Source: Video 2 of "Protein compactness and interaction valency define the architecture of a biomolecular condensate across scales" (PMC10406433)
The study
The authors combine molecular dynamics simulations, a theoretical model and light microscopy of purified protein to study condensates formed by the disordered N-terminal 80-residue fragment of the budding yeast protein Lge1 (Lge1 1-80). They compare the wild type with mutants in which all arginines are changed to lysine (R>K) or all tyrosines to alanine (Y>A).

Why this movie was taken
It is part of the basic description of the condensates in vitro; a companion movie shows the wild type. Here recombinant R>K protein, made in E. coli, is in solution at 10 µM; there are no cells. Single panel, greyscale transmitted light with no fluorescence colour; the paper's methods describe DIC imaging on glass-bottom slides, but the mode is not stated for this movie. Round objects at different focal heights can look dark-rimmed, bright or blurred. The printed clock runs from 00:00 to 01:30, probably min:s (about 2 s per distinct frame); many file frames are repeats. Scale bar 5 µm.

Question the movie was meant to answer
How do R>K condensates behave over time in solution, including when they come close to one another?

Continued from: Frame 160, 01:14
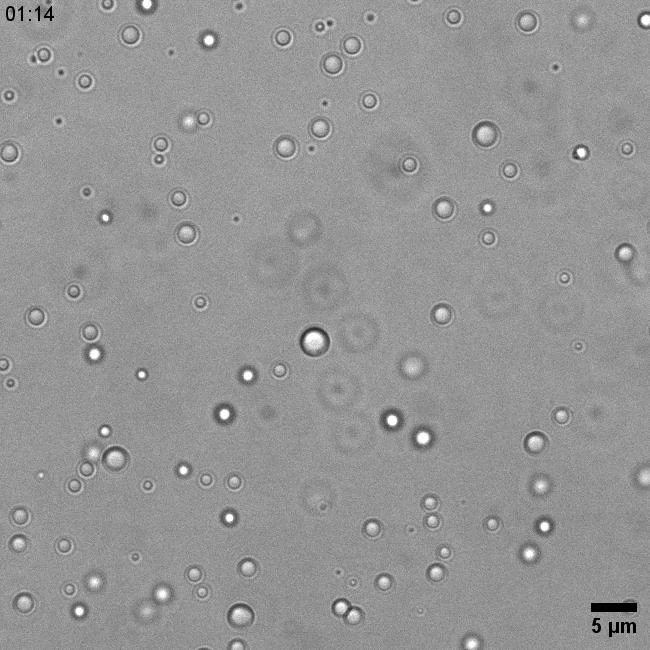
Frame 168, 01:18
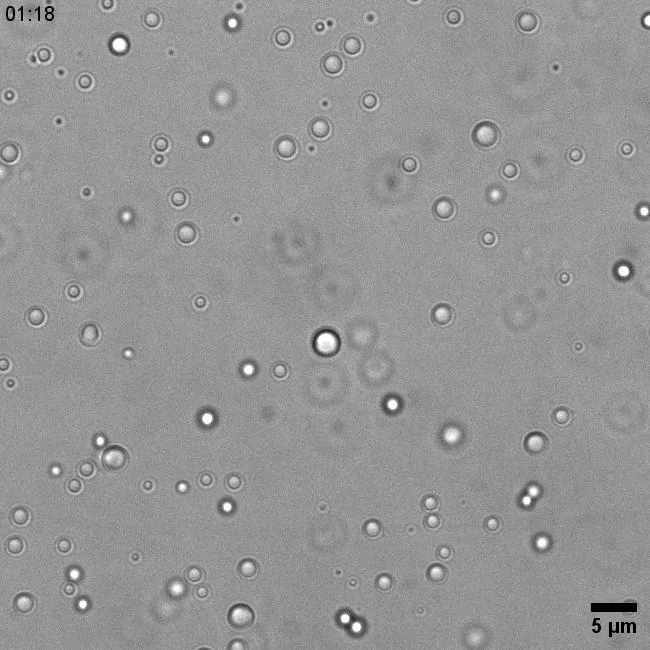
The R>K droplets add at least one fusion, caught while rounding. At left, a mobile droplet about 2.5 µm from a settled one meets it at 01:16; by 01:18 they form one larger, clearly oval body. Surface tension has already erased the neck, with protein-network viscosity probably slowing the last rounding.

The overlap at right resolves as a probable fusion: by 01:16 one round droplet occupies the tiny fixed droplet's place. At lower left, a mobile droplet overlaps the rim of a large settled one at 01:16. By 01:18 it has no outline of its own, but an off-centre bright spot remains within the host, much as when a droplet lay over it at 01:12 and then moved off. The host is not measurably wider, so another passage above or below is at least as likely as absorption.

The bottom doublet stays about 1.6 µm apart while both droplets shift focus together, favouring paired motion over attachment to the glass. Two mobile droplets at lower right close from 4.5 to 1.2 µm but remain distinct. At upper left, a previously sharp droplet leaves focus and drifts away, another sign of weak attachment.

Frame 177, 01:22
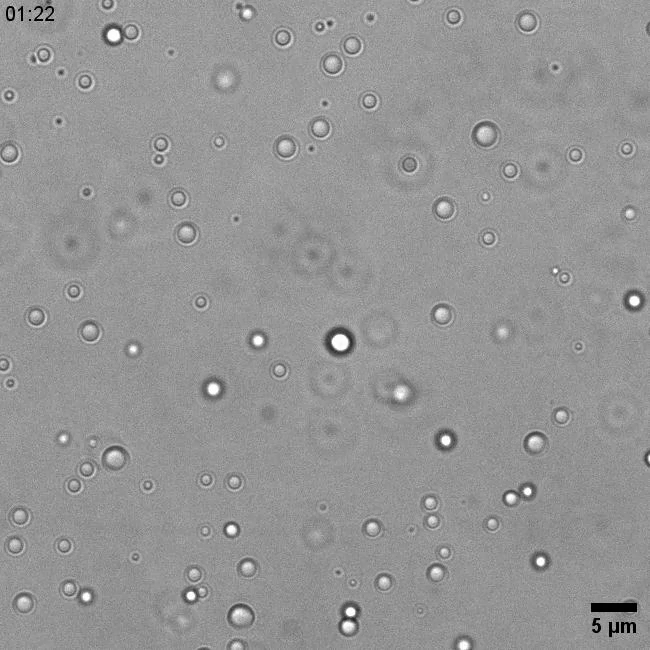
The R>K droplets finish one fusion and add another, so the condensate is still fluid after about 80 s. At left, the slightly oval body seen at 01:18 is round by 01:20 and stays so; the final rounding took about 2 s, as surface tension outlasted the network's viscous drag. At lower left, a mobile droplet overlaps a small settled one at 01:20, and by 01:22 one visibly larger sphere occupies the settled droplet's place.

The bottom doublet remains two droplets about 1.7 µm apart. Its axis turns to near-vertical and the lower droplet comes closer to focus, so it keeps drifting as a pair without fusing. The mobile pair at lower right parts to about 2.4 µm, then closes again to 1.9 µm, so its earlier near-contact was not firm adhesion.

Several small droplets come into sharp focus, probably settling near the glass. Conversely, a sharp droplet near the upper left wanders to within about 2 µm of a mobile neighbour without merging.

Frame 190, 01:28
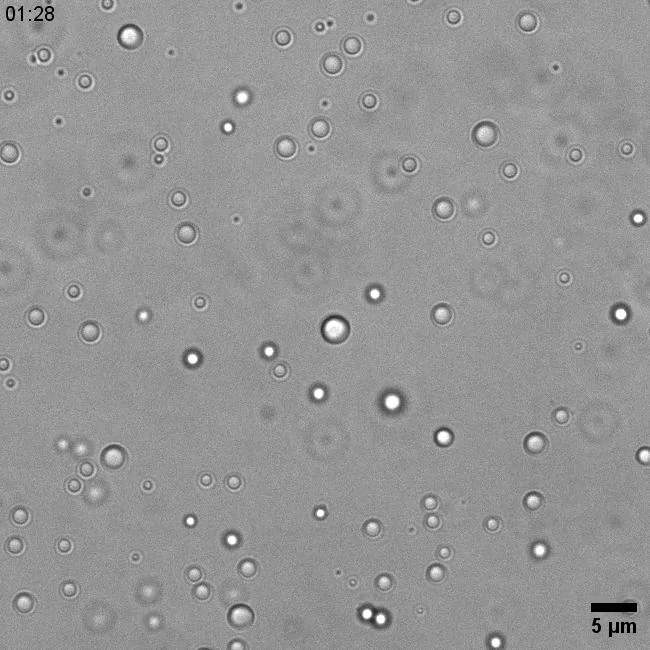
The R>K droplets go through a burst of coalescence, with four fusions, three of them caught while rounding, so the condensate is still fluid at the end of the movie. At upper left, a mobile droplet and its sharp neighbour form an oval by 01:24 that is round by 01:26; the merged droplet, about 2.5 µm across, shifts focus, so it is free to move. Right of centre, two suspended droplets become one elongated body, then a sphere by 01:26.

At lower right, the mobile pair that had repeatedly parted is still two droplets at 01:24, both in similar focus with centres about 2 µm apart. It shares a lobed body at 01:26 and is one sphere at 01:28, so delayed contact again gives way to rapid rounding by surface tension. At lower left, a mobile droplet joins a settled one, leaving a larger sphere in its place.

The bottom doublet turns again but stays double, about 1.6–1.7 µm apart. Several small droplets in focus at 01:22 have lifted away, so some apparent settling was only transient.

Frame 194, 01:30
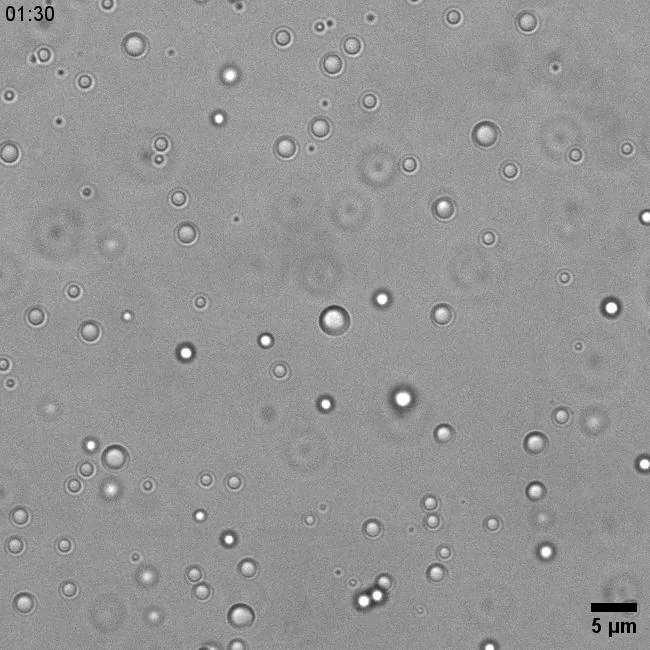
The R>K droplets show no clear new fusion in this last 2 s, and the movie ends with the condensate still coarsening through chance encounters. The bottom doublet turns again and drifts almost 2 µm, bringing one member within about 1.7 µm of a settled droplet. Its own spacing stays near 1.6 µm, which favours weak adhesion or fluid coupling with a surface film still undrained. Near the middle, a small mobile droplet moves from about 2.3 to 3.5 µm from its settled neighbour without merging.

The merged droplets at upper left and centre stay round; the first comes into sharper focus, probably sinking toward the glass. A blurred droplet right of the upper centre is no longer seen beside a settled one, which now carries an off-centre bright spot. The mobile droplet may therefore lie over or under it, and fusion is not shown.

Across 90 s, repeated coalescence with rounding in seconds shows a fluid network despite the arginine loss. Comparing its viscosity with wild type would need matched fusion measurements.

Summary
The R>K protein forms droplets that behave as a liquid. Disordered chains are probably held together by many short-lived contacts, which break and re-form fast enough for surface tension to reshape the merged protein. The droplets were already present at 00:00, some apparently resting on the glass and others wandering by Brownian motion. From 00:02–00:04 onward, mobile droplets fused with settled ones, including tiny specks, and with each other. Most pairs were round within about 2 s. Intermediate shapes were caught at 00:20 (oval, a sphere by 00:24), 00:28 (pear-shaped, round by 00:30), 01:18 (oval, round by 01:20) and 01:26 (lobed, round by 01:28). The large central pair approached and parted at 00:46–00:48, then shared an oval at 00:54 and was nearly round by 00:58. Many other encounters ended without fusion, often probably because the droplets passed at different heights. Several fusions at 01:22–01:28 show no hardening within 90 s. Productive contact, rather than rounding, probably limits coarsening.

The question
R>K condensates stay mobile in solution, and when they make productive contact they coalesce and relax to a near-sphere within seconds. The movie answers this clearly: 00:20–00:24, 00:52–00:58 and 01:22–01:28 show approach, a joined intermediate and rounding. Replacing arginine with lysine therefore does not abolish condensation or fluidity under these conditions. Closeness alone is not enough, because some neighbours part and the bottom doublet stays double from about 01:06 to 01:30. The movie only partly explains these failures, since height is unresolved. It also cannot say whether R>K droplets are more or less viscous than wild type, or which chain contacts hold them together. The wild-type companion movie was made at 1 µM protein, against 10 µM here, so how often droplets fuse cannot be compared directly either.

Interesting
1. Some pairs linger before fusing. The bottom doublet turns and drifts together for over 20 s, yet other delayed pairs round quickly once joined. Charge repulsion or a slowly draining film could delay contact; I am moderately sure of the delay, not of its cause. Optical-trap fusion at different salt concentrations, with zeta-potential measurements, would test this.

2. Tiny settled droplets persist beside much larger ones, including one near the large upper-centre droplets, with no sign of shrinkage between 00:00 and 01:30. Others are lost only when a mobile droplet takes their place, as at the left side at 00:46 and 00:54. Ripening through the dilute phase therefore seems slow compared with coalescence. I am fairly sure for this time span, although some specks may not be condensate. Hour-long imaging of labelled protein, with dilute-phase concentration measured, would test it.

3. The large central pair (about 2.9 µm once merged) fell from 1.26 to 1.07 times longer than wide in about 4 s, whereas the upper-left pair (about 2.5 µm) went from a similar oval to round within 2 s. This suggests viscosity-limited relaxation that scales with size, but confidence is low because sampling is coarse and few pairs were timed. Fast imaging across sizes, matched with wild type, would give viscosity relative to surface tension.

4. One large settled droplet near the bottom slowly goes from round to about 15% longer than wide by 00:48 and stays so, without any visible fusion. Uneven spreading on the glass is the likeliest cause, with moderate confidence; local stiffening is possible. Side-view imaging, or glass with a different coating, would separate these.

